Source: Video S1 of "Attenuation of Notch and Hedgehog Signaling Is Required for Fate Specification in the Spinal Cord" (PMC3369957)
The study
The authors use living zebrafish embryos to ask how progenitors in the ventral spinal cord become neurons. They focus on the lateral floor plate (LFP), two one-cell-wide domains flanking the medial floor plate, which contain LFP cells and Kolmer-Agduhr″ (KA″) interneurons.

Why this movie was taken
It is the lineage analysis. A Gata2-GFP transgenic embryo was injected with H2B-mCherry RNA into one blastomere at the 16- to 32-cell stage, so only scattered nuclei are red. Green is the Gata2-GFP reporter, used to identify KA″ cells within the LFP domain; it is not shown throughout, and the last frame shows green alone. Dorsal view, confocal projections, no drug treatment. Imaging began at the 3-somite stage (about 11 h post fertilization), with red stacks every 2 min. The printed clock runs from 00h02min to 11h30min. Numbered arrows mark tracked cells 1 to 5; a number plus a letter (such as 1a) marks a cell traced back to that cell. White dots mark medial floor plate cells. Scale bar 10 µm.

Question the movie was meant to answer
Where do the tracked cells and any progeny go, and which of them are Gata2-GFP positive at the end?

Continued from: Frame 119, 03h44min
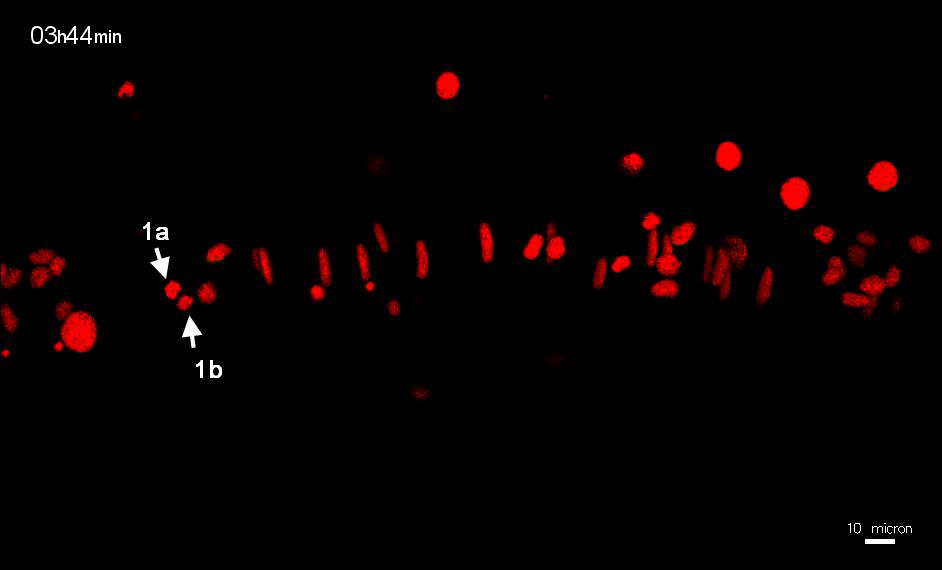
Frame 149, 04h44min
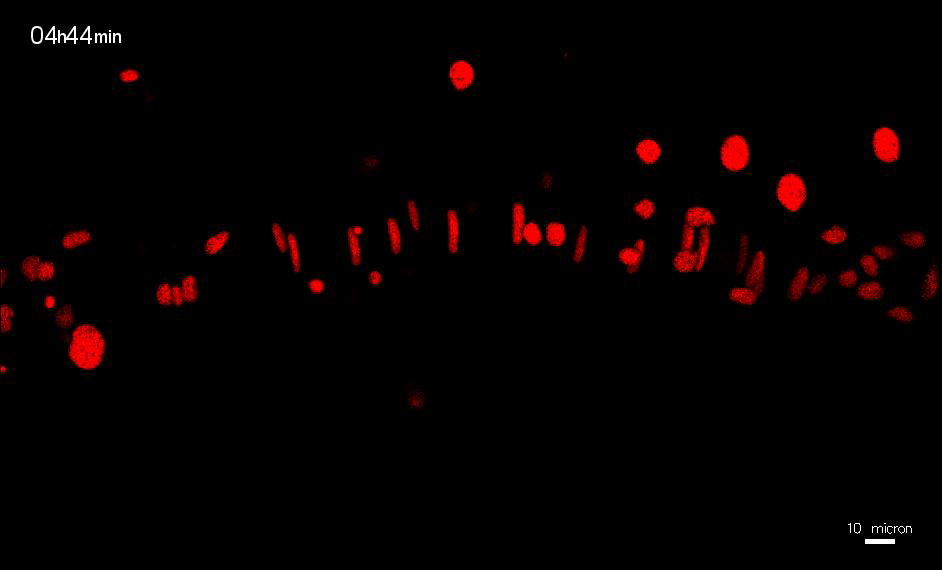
Cell 1 completes division, and its daughters stay together instead of separating across the row as the sisters of cells 2 and 3 did. 1a and 1b turn to lie nearly across the axis by 03h54min, then swing along it. A third nucleus closes in beside them until all three lie only about 4 to 5 µm apart. Followed by position from its birth at 01h32min, this third cell is 2a, so daughters of two different progenitors now share one short stretch on the same side, while 2b stays across the midline.

Neural tissue and notochord keep sliding past each other. The elongated nuclei shift together by about 10 to 12 µm with nearly constant spacing, while many round nuclei barely move, which supports separate layers. An exception is one round nucleus that elongates and travels about 25 µm along the row's edge, mostly between 03h54min and 04h14min, then stalls, suggesting active migration.

A dense body, probably apoptotic debris, moves about 18 µm across the row, perhaps carried by a neighbour. New beads at one end suggest another death or debris entering the imaged depth. Fate remains unreadable.

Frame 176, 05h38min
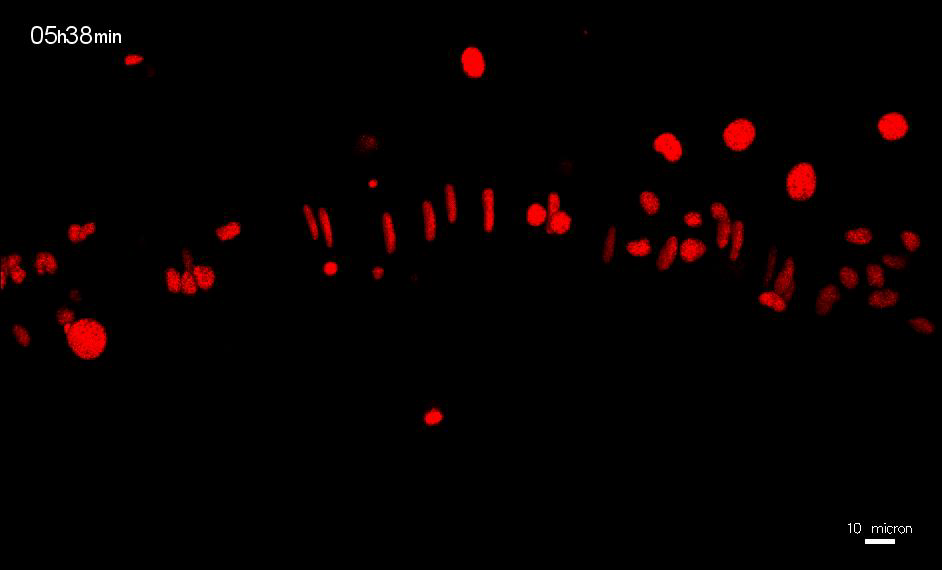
Cell 4 divides, so four of the five tracked cells have now proved to be cycling progenitors, with mitoses spread over almost four hours. Its broad, mottled nucleus rounds up by about 05h02min and becomes a ragged mass at 05h12min, consistent with prometaphase. By 05h20min 4a and 4b are about 7 µm apart on an oblique axis. They then turn to lie nearly along the body axis, about 9 µm apart, and their chromatin begins to smooth. Both stay on the same side of the row, like cell 1's daughters, so separation across the row is not universal. No division of cell 5 has been labelled, and fate remains unreadable.

The elongated nuclei advance about 9 to 12 µm past round nuclei that move only 2 to 4 µm, strengthening the case for notochord sliding beneath neural tissue. One dense apoptotic body leaves the row's edge, mainly between 05h12min and 05h20min, perhaps carried by a phagocytic neighbour.

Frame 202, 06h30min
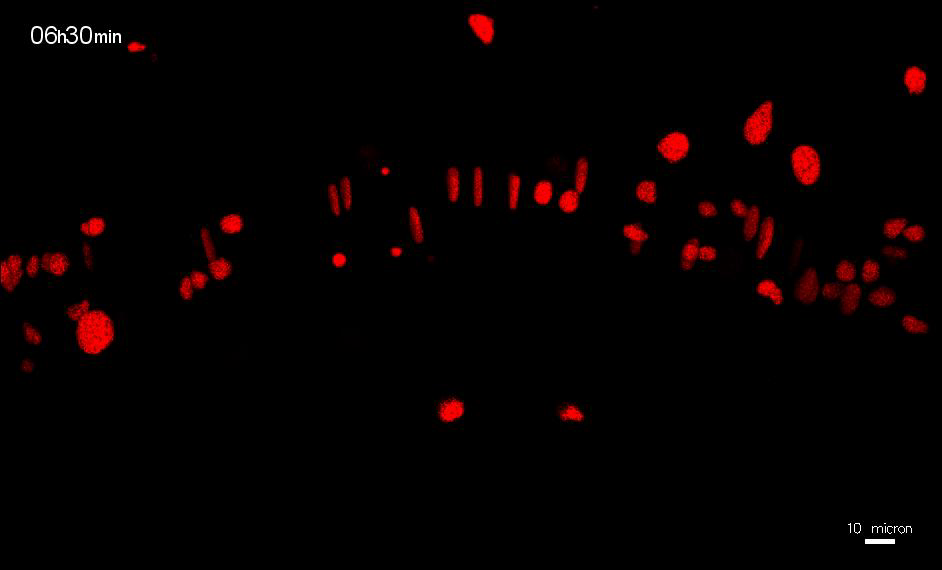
Cell 5 divides, so all five tracked cells have now proved to be cycling progenitors, with mitoses spread over nearly five hours. Its round nucleus flattens against an elongated neighbour by about 06h04min. At 06h08min its condensed chromatin forms a bar along the body axis, and by 06h12min the chromatin lies across it, so the metaphase plate, and presumably the spindle, turned just before anaphase. Sister plates part along the axis at 06h14min and reach about 10 µm apart by 06h18min. They then draw back together to about 5 to 6 µm from 06h22min on, as sister nuclei can when the daughters relax after cytokinesis, and one overlaps the elongated neighbour. Like cell 4's daughters, they stay on one side of the row. Whether both will switch on Gata2-GFP is still unreadable.

The elongated nuclei again shift together by about 9 µm while round ones beside them move about 2 to 3 µm, so probable notochord keeps sliding beneath neural tissue. One emerges from behind a round pair, confirming overlap there. A large lateral nucleus stretches into a teardrop, probably deformed as its cell moves or is squeezed; it does not divide.

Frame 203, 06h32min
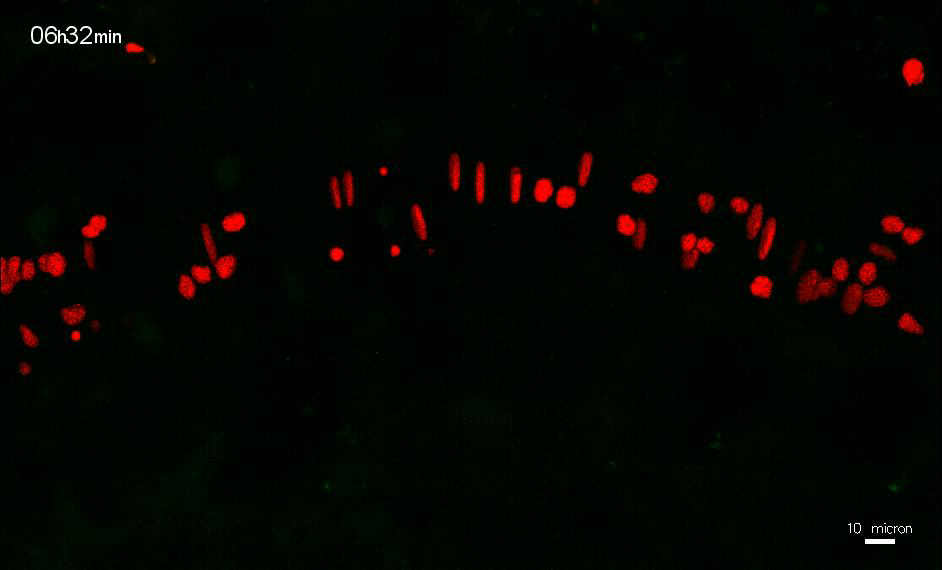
Gata2-GFP is shown here for the first time, and no labelled nucleus has a clear GFP-filled cell around it. The few faint, diffuse patches beside the row barely exceed background, so they cannot be assigned to cells 1 to 5 or their progeny. At roughly 17.5 h post fertilization, KA″ fate may be undecided, or the reporter may lag behind it, since GFP must be made and mature. A weak signal therefore does not rule out commitment.

Cell 5's probable daughters remain sisters side by side, about 5 µm apart, as smoother, rounder nuclei, suggesting that the nuclear envelope is reforming. The elongated nucleus they overlapped is now exposed, supporting a separate layer.

Most large nuclei vanish together within two minutes, while the axial row stays put. This means a changed imaging depth, not death, and fits their superficial position. A lobed nucleus at the row's edge becomes more compact, but overlap or early mitosis cannot be distinguished.

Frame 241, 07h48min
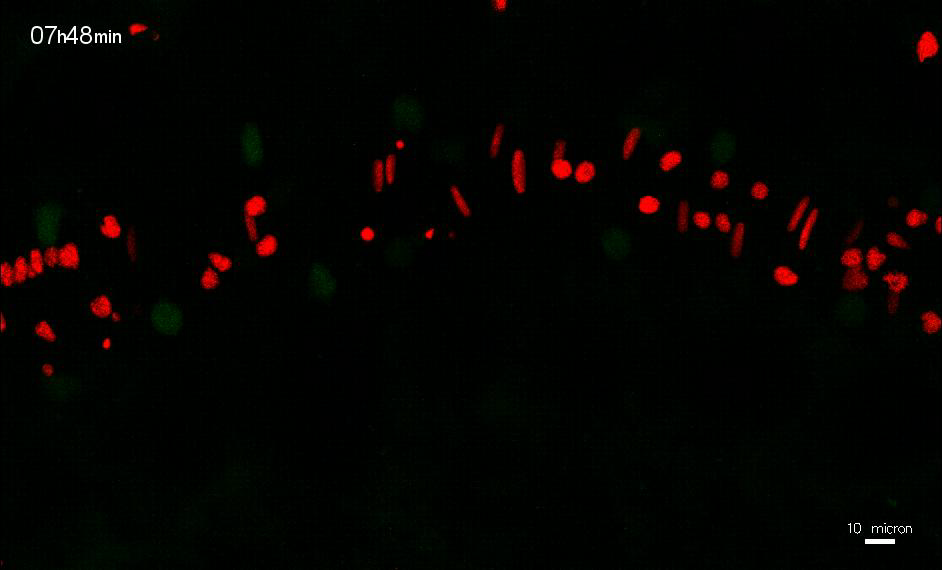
Scattered cells are now accumulating Gata2-GFP, and some are still dividing, so the reporter comes on before these cells' last division. Signal barely above background at 06h32min becomes discrete, cell-sized patches that brighten slowly on both sides of the axis. One lateral GFP-positive cell rounds into a near-perfect disc by about 07h04min, splits into two lobes at 07h14min, and its lobes then close up, as expected of mitotic rounding followed by cytokinesis. Two more have just rounded by 07h48min. Positive cells are spaced apart, a pattern that Notch-mediated lateral inhibition could produce, though this is untested here. None clearly surrounds an H2B-mCherry nucleus, so no tracked progeny can yet be scored. Many lie lateral to the labelled row, about 40 to 45 µm across from one another; some may therefore belong to other Gata2-expressing lineages, such as V2 cells, whose progenitors make a final paired division (PMC9799969), and not be KA″ cells.

Cell 5's daughters stay paired about 7 µm apart, moving about 5 µm while nearby elongated nuclei slide about 15 µm. The lobed nucleus becomes smooth again without dividing, arguing against early mitosis. Another labelled nucleus turns ragged by 07h42min and is a condensed bar by 07h46min, consistent with prometaphase to metaphase.

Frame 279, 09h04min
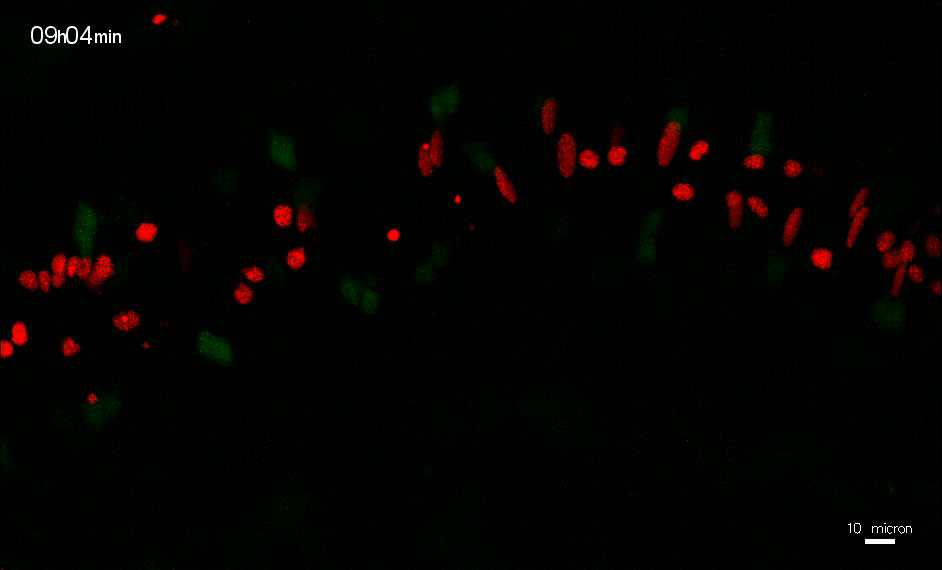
Gata2-GFP cells keep dividing, and at least one now grows a process. A GFP-positive cell that had rounded by 07h42min stays a smooth disc until 07h52min, becomes two-lobed at 07h54min, and by 07h58min is two bodies about 8 µm apart joined by a narrow neck. This sequence is mitotic rounding and cytokinesis, not an unlabelled neighbour switching on. A second rounded cell becomes elongated, with a pointed end, after 08h00min; it may have divided in depth, since its two halves are not resolved. A third elongated cell separates into two by about 08h52min. Near one end of the row, a bright cell extends a thin, tapering process roughly 5 to 10 µm along the axis by 08h46min, so neuronal shaping overlaps with these divisions.

One elongated GFP patch touches 4a without enclosing it, so no tracked progeny can be scored. A labelled cell outside the tracked set also divides, its sister masses about 9 µm apart at 08h02min.

One dense fragment stays within a lateral nucleus's outline from about 08h26min, and another lies over a GFP-positive cell, suggesting engulfment, though stacking in depth could explain both.

Several elongated nuclei broaden while advancing about 12 to 16 µm, against 7 to 11 µm for many round ones. Notochord cells may be reshaping or starting to vacuolate.

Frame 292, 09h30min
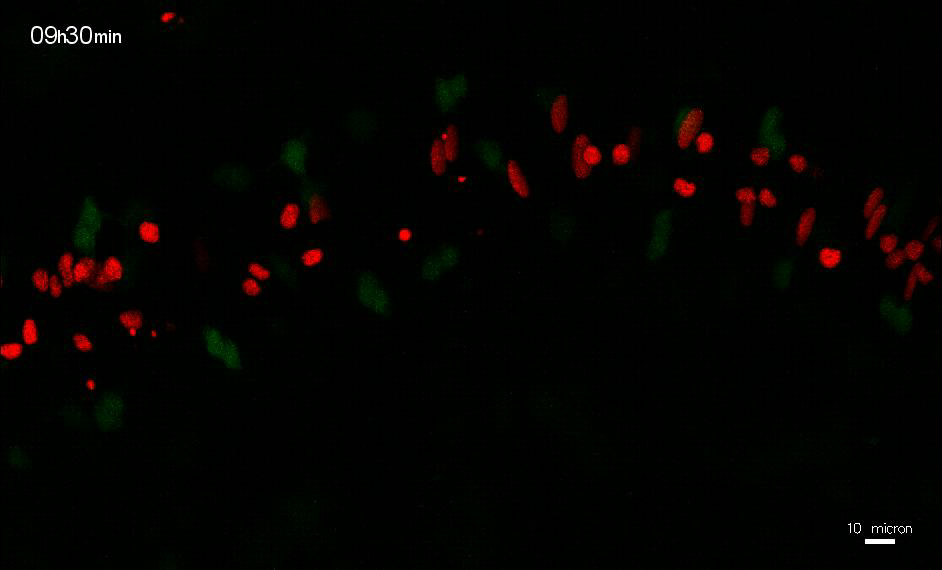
Gata2-GFP cells keep changing shape as they settle after division. Two of the pairs draw together into single elongated patches, so newborn sisters probably stay in contact, while others become lobed or curved, and one contracts into a rounded body tapering toward the row. The bright cell near one end keeps its thin process and now looks two-lobed; this fits early neuronal shaping, though jostling by neighbours could contribute and no long axon is clear. A few dim cells also become easier to see, so reporter onset is probably staggered.

4a, which had touched the tip of a GFP-positive cell, ends up beside it, still not enclosed. A dim GFP cell lies next to 1b but surrounds neither 1a nor 1b, and an elongated nucleus overlapping another GFP patch probably lies in a different layer. No tracked progeny is therefore positive yet.

Two dense fragments separate from the cells they overlapped, one to its nucleus's edge and one about 7 to 8 µm clear of the GFP-positive cell. Stacking in depth now explains that GFP-positive cell better than engulfment. Most elongated nuclei advance about 4 to 5 µm against 1 to 3 µm for round neighbours, so probable notochord keeps sliding; no labelled nucleus clearly divides.

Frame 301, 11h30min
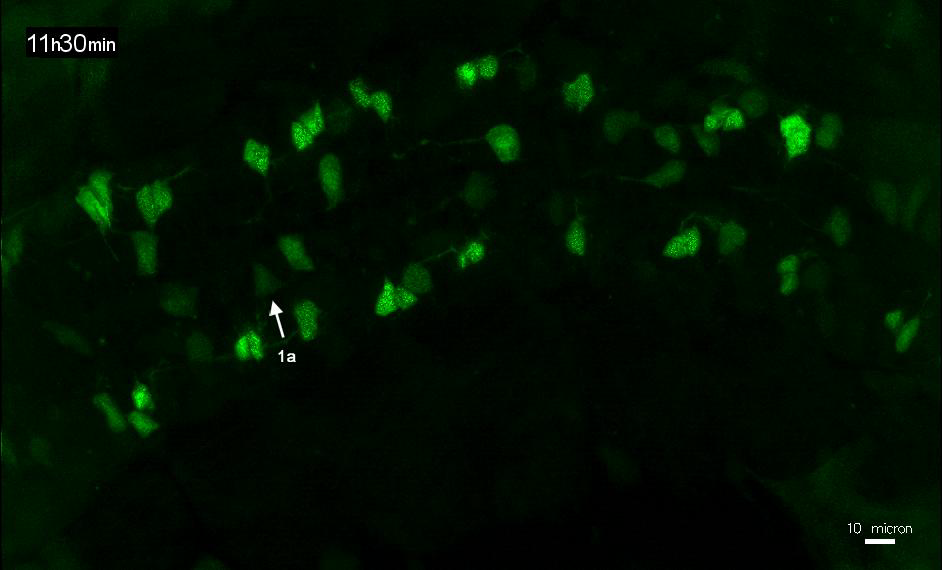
Sister cells 1a and 1b now differ in fate: 1a is weakly Gata2-GFP positive, identifying it as a KA″ cell, while 1b, about 7 µm away, shows no signal above its surroundings. Their common progenitor could therefore yield both a neuron and an LFP cell. Blocking Notch at these stages is reported to make extra KA″ cells at the expense of LFP cells (PMC7581942), so unequal Notch signalling might set this difference, but that is untested here. 1a's signal, about three times that in 1b yet well below most GFP cells, suggests late onset, so other progeny could still switch on.

No other numbered daughter is clearly positive; 3b and 4a only lie against bright GFP cells. Each tracked cell has two surviving descendants beside the medial floor plate file. Pairs 1, 4 and 5 kept to one side, whereas 2a/2b and 3a/3b, from the two progenitors that divided at the midline, lie 16 to 17 µm apart on opposite sides.

Many other GFP-positive cells now extend thin processes, probably axons, supporting neuronal differentiation. The outer ones are probably other interneurons, such as V2 cells. Their tight pairs fit the divisions of GFP-positive cells seen between 07h14min and 08h52min. Background also rises, so brightness across this two-hour gap is not directly comparable.

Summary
Ventral spinal cord progenitors keep dividing while their tissue narrows and lengthens; later, scattered cells switch on Gata2-GFP, divide and take on neuronal shapes. Convergence is clearest in the two dotted medial floor plate cells, about 20 µm apart across the axis at 00h02min and in single file by 03h04min. Probable notochord nuclei slide past rounder neural ones for hours. All five tracked cells divide: cell 2 at 01h32min, cell 3 at 03h36min, cell 1 by 03h44min, cell 4 by 05h20min and cell 5 at 06h14min. Other labelled cells divide too, and a few probably die; the first two, from about 01h42min, are sisters born at 00h04min. Gata2-GFP is near background at 06h32min, then brightens in scattered cells, several of which round up and split between 07h14min and 08h52min. A first thin process appears by 08h46min, many by 11h30min, when 1a is weakly positive. From other work, the midline supplies Hedgehog signals and Notch restrains neuronal differentiation; neither pathway was tested here.

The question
Partly answered. Each tracked cell divides once, and both daughters end beside the medial floor plate. Cell 2 converges on the midline and cell 3 crosses to it before dividing; their daughters end on opposite sides, whereas pairs 1, 4 and 5 stay on one side (11h30min, with nuclei and GFP). Only 1a is clearly, though weakly, Gata2-GFP positive, as the final GFP-only frame confirms; 1b is not. One progenitor therefore gave a KA″ cell and a GFP-negative sister, presumably an LFP cell, whereas the other four gave no clearly positive progeny. Limits are the single positive family, late reporter onset, sparse labels between divisions and the gap after 09h30min. Negative cells might still switch on, and the cause of the sister difference is untested.

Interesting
Cells 2 and 3 divide at or near the midline with transverse spindles and place sisters on both sides; cells 1, 4 and 5 divide off it and do not. Cells 1 and 3 divide minutes apart, so position and spindle orientation, rather than timing, may decide bilateral placement. Confidence is good for the placement and moderate for the link. Test: image membranes and spindles, then disrupt Pard3-dependent midline-crossing divisions.

Some Gata2-GFP cells divide after switching on, and many sit in tight pairs at 11h30min. These may be sister neurons from committed precursors such as V2 progenitors, unlike 1a/1b, whose mother divided hours before 1a's signal. Confidence is good for the clearest divisions and low for the pairs' identity, because most lack H2B-mCherry. Test: photoconvert single GFP-positive cells and stain sisters for V2a, V2b and KA″ markers.

The two labelled cells that die first are sisters about 100 minutes old. A shared inherited fault, such as damage in the mother or a faulty mitosis, could explain this. Confidence is good for the lineage and low for the cause. Test: compare death rates in sister pairs with and without injection, using a DNA-damage marker.

